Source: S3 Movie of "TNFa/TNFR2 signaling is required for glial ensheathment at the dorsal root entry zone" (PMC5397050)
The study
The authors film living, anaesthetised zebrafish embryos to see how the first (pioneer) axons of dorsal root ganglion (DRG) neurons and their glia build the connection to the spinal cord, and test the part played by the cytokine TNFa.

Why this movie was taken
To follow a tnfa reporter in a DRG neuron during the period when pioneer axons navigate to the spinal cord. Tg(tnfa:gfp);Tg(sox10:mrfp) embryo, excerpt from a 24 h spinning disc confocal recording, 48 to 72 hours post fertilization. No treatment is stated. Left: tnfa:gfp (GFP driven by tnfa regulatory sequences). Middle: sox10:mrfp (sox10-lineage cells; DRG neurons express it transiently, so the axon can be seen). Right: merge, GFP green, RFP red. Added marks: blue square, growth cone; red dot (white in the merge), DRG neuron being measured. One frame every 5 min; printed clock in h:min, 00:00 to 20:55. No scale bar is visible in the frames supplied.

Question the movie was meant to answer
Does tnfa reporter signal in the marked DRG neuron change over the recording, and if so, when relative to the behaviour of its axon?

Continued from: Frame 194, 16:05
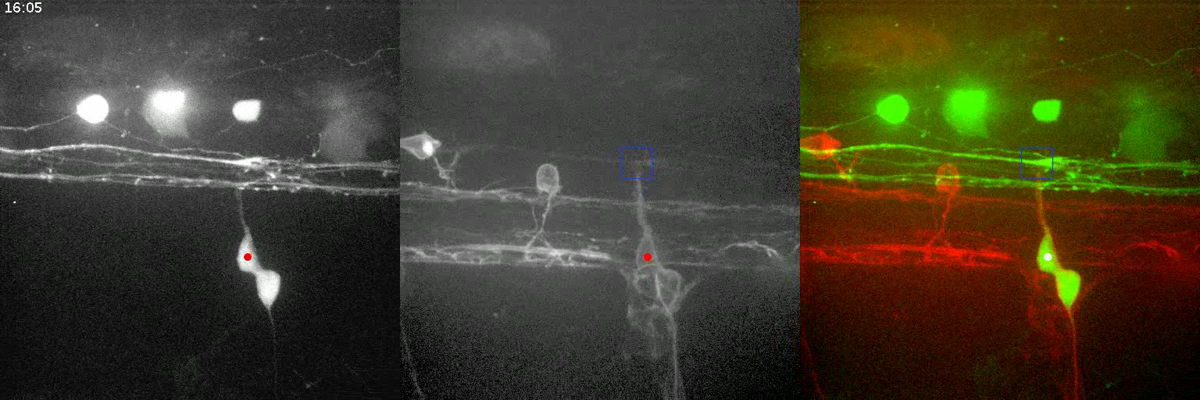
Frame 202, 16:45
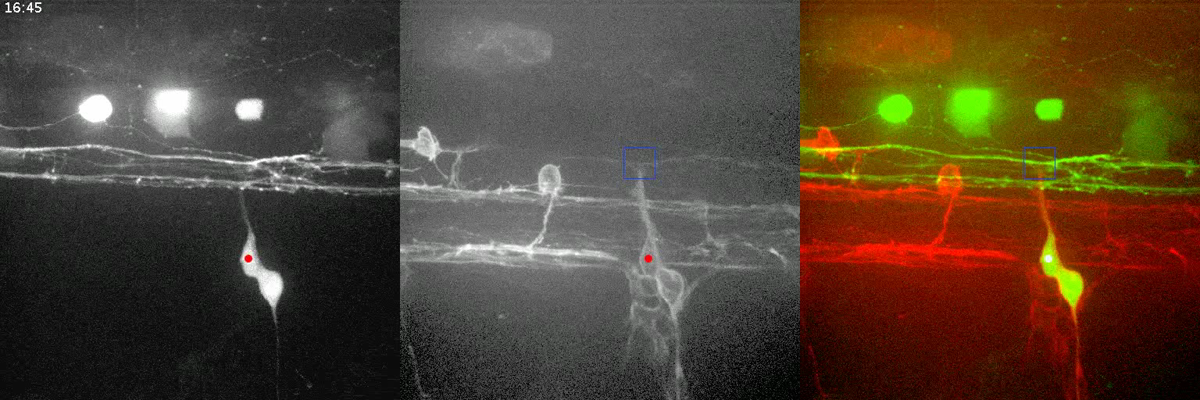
The marked DRG neuron is still gaining tnfa reporter, more slowly. Its soma is slightly brighter than at 16:05, and the ventral neuron rises too, although its brightest parts are now clipped at the display ceiling. The Rohon-Beard somata do not brighten. Stable GFP cannot show whether transcription continues at the same rate. The pioneer axon keeps its tnfa:gfp-filled shaft up to the tract, where its branch point is faint in sox10:mrfp.

The separate longitudinal axon grows on past that branch point, its frayed, branching growth cone now clearly beyond it, and sox10:mrfp extends with it. Whatever contact they made, the pioneer did not halt it, and the two axons now share the same tract.

The stalked, oligodendrocyte-like cell is apparently consolidating its ventral contact: its forked stalk base becomes one thicker process by about 16:40, and gaps in the sox10-positive sheet below it fill in. This is probably membrane spreading along axons during early ensheathment. Beyond the ganglion, a progenitor-like cell's fine branches become visible between the sox10-positive tracts, probably still sampling axons.

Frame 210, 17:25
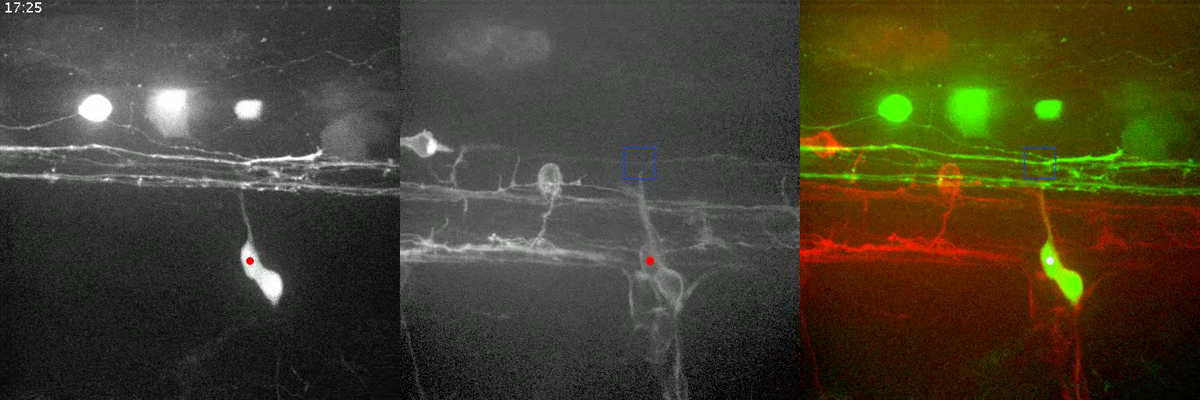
The marked DRG neuron sustains its tnfa reporter, with no measurable change since 16:45 and no step linked to axon behaviour; a raised tnfa:gfp background from about 17:00 makes small changes hard to judge. Its tnfa:gfp-filled shaft still reaches the dorsal tract, and its branch point stays in place. The thin tnfa:gfp process below the ventral neuron fades by about 17:00 while the nerve column persists, so a depth change is likelier than retraction.

The separate longitudinal axon reorganises beyond the pioneer's branch point: its frayed branches give way to a thicker, smoother, upturned end by 17:20. It has probably pruned weak branches and bundled microtubules into one.

Oligodendrocyte-lineage cells remain exploratory. The dorsal progenitor-like cell pushes branched processes along the tract around 17:00–17:05, then withdraws most, leaving a compact body by 17:25. The stalked cell's ventral sheet thins and its base splays into fine, irregular branches, so the consolidation I inferred at 16:45 was not stable. The sox10:mrfp dims overall, but the changed branching suggests real membrane remodelling.

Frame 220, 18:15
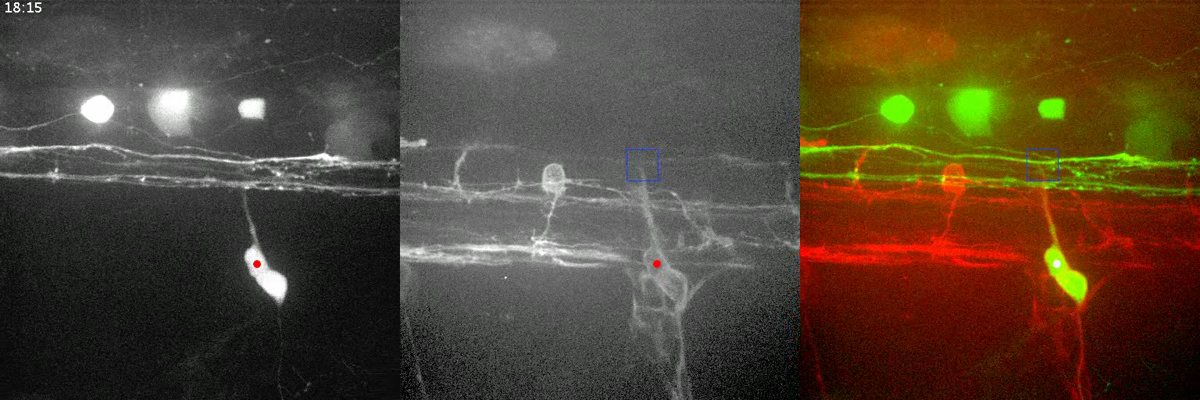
Glial membrane at the stalked cell's foot returns to consolidating its ventral contact, this time by aligning along the axons. The splayed branches draw together from about 17:50, and by 18:15 the irregular sheet has become smoother, parallel sox10-positive strands meeting at a compact foot. Unstable branches are probably being withdrawn while membrane spreads along chosen axons, as in early ensheathment. Whether all these strands belong to the stalked cell or also to progenitors in the ventral tract is unresolved. A general rise in sox10:mrfp may add brightness but would not straighten the branches. Wrapping itself is not resolved.

The dorsal progenitor-like cell, now compact, migrates steadily out of view. Beyond the ganglion, another sends a branching process obliquely between the tracts, toward the dorsal one.

The marked DRG neuron resumes a slow rise in tnfa reporter, and its brightest parts begin to clip at the display ceiling. Its branched axon does not visibly change. The thin tnfa:gfp process below the ventral neuron reappears by 18:00, supporting the earlier reading of a depth change. The separate longitudinal axon slows: its thick, upturned end thins and flattens with little advance.

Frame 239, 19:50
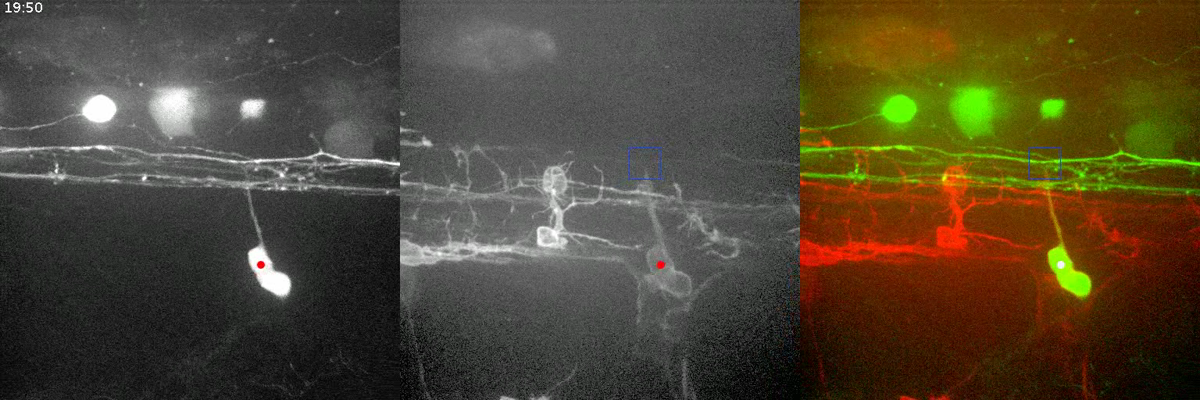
The oligodendrocyte-lineage cells move from consolidation to renewed branching, and a second cell body arrives. From about 19:00 a thin process rises beside the stalked cell's main stalk, and by 19:20 its ventral foot splays into curved branches. At 19:40 a compact sox10-positive body appears at that foot while the round dorsal soma persists unchanged. It is probably a second progenitor moving in along the ventral tract or up into focus; no division is seen. Its branches already climb the stalk and reach toward the dorsal tract by 19:50, so much of the foot's remodelling may be this cell's. The strands toward the ganglion fade, but a depth change probably contributes, since the nerve and one Rohon-Beard soma dim too. Fine branches also spread from both tracts, probably testing axons.

The marked DRG neuron continues to brighten, and about half its soma is now clipped at the display ceiling, so any plateau could not be seen. Its branch point is faint within the dorsal tract. The separate longitudinal axon has extended onward again, its upturned end now a small kink on a continuous fibre.

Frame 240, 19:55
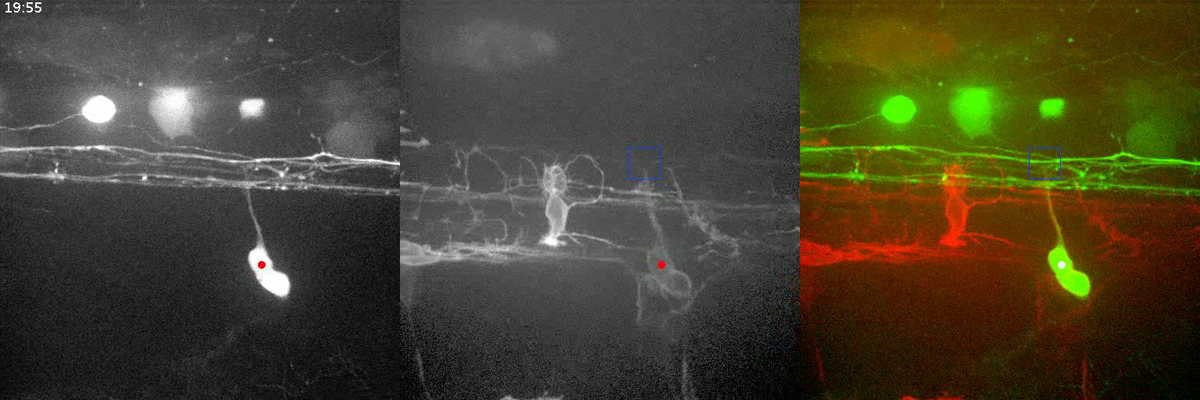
A second oligodendrocyte-lineage cell climbs the stalked cell's process toward the dorsal tract. At 19:50 sox10:mrfp outlined a round dorsal soma and a compact body at the ventral foot, joined by a narrow stalk. Now the compact body has left the foot, which is flattened, and the stalk holds a broad spindle with a dim interior, probably the body with its nucleus. The round dorsal outline is still there, so the stalked cell's own soma has not moved; two cells are overlapping, and the newcomer is moving dorsally, pulled by motors and actomyosin or squeezing along existing membrane. A stalked cell already in place at about 48 hpf and still so stationary could be a sox10:mrfp-labelled spinal neuron rather than glia.

The side branch from the stalk now continues dorsally as a thin arc into the tracts, probably sampling axons ahead of the body. Beyond the ganglion, another sox10-positive cell uncurls into a longer, more branched form.

The marked DRG neuron and its axon shaft keep their strong tnfa:gfp, though with the soma clipped a small response would be missed.

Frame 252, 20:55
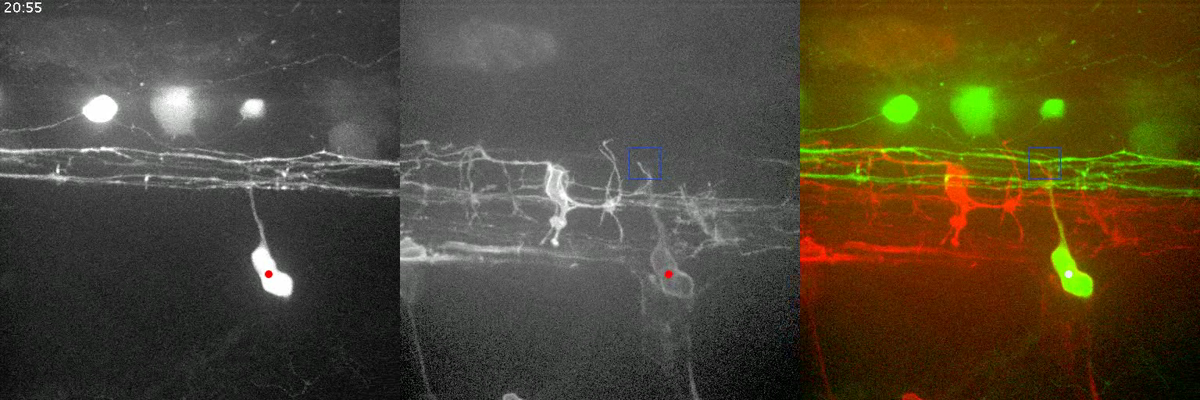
The second oligodendrocyte-lineage cell completes its move to the dorsal tract. Its body rises along the stalk and by about 20:35 lies beside the stalked cell's round soma, whose outline is still visible at 20:55, leaving a small swelling and a thin forked foot. Known progenitors migrate from the ventral cord to sensory axons at this age (PMC9207214), which this route resembles. Its looped side branch opens, thickens and by 20:55 ends in a branched node toward the ganglion, while another process strengthens along the dorsal tract. Microtubules are probably stabilising chosen processes on axons; wrapping is not resolved.

The marked DRG neuron stays very bright in tnfa:gfp, with most of its soma clipped. The mark now sits nearer its border with the ventral neuron, so a measurement there could mix both. A thin sox10:mrfp process near the branch point may be the pioneer's or a glial cell's.

Overall, tnfa:gfp became detectable at about 05:45–06:15, as the pioneer axon bifurcated along the tract, and then rose until the display saturated, without a demonstrable plateau. The timing matches entry; causation is not shown.

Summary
DRG neurons wire the body to the spinal cord by sending a pioneer axon to the dorsal root entry zone, where its growth cone must cross into the cord and join the longitudinal tracts. At 00:00 the axon had already set out, and its neuron showed no detectable tnfa:gfp, although presumed Rohon-Beard neurons and longitudinal axons were bright. The growth cone partly withdrew and returned (01:00–02:00), probed with filopodia-like fingers (03:00) and became a compact club (about 05:00). It then bifurcated, sending arms both ways along the tract from about 05:40, clear by 06:25, which probably marks cord entry. Reporter became detectable in the marked neuron over the same period, rose for hours and filled the axon up to the tract (by about 14:35). A neighbouring sox10-positive, presumably glial cell probably divided (about 09:00). A separate axon positive for both markers, probably from another DRG neuron, later grew past the branch point (about 15:20–16:45). Oligodendrocyte-lineage cells sampled axons, and one climbed a stalked cell's process to the dorsal tract (19:40–20:35).

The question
Yes, the marked neuron's tnfa reporter changes: undetectable at 00:00 and 03:00, above noise at about 05:45, clear by 06:15, about doubled between 08:00 and 10:40, and still rising until the display saturates after about 18:15. No plateau can be shown. Detection coincides with bifurcation (about 05:40–06:25), which related work uses as the criterion for entry; that work also reports TNFa upregulated at pioneer axons as they enter (PMC6362287). GFP maturation means transcription probably began before the arms formed, during late probing or compaction. The movie answers the first part clearly and the timing closely, but one neuron cannot show cause, entry depth is not resolved, stable GFP hides shutdown, and late measurements may mix in the adjacent ventral neuron.

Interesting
The ventral neighbour, probably a second DRG neuron, becomes detectable about two hours before the marked neuron, before the pioneer bifurcates, and both then rise almost equally (about 07:25–13:20). A maturation programme or a shared ganglion signal could drive this, independently of one axon's entry. Confidence is high for the order and parallel rise, low for the cause. Ablating one neuron, or blocking entry of one axon, with a destabilised tnfa reporter would test it.

The marked soma comes to lie farther from the dorsal tract and closer to its neighbour between 10:40 and 20:55, while its axon stays attached and lengthens. An axon anchored by its two arms in the cord may grow by stretch as the ganglion compacts. Confidence is moderate, since depth contributes. Tracking nuclei in 3D and cutting the axon to look for recoil would test this.

A second oligodendrocyte-lineage body climbs the stalked cell's process while that cell's round soma stays put, perhaps using it as a path to sensory axons. Confidence is high that two bodies are present, low that the stalk guides migration. Ablating the stalked cell before the second arrives, with single-cell labels, would test this.

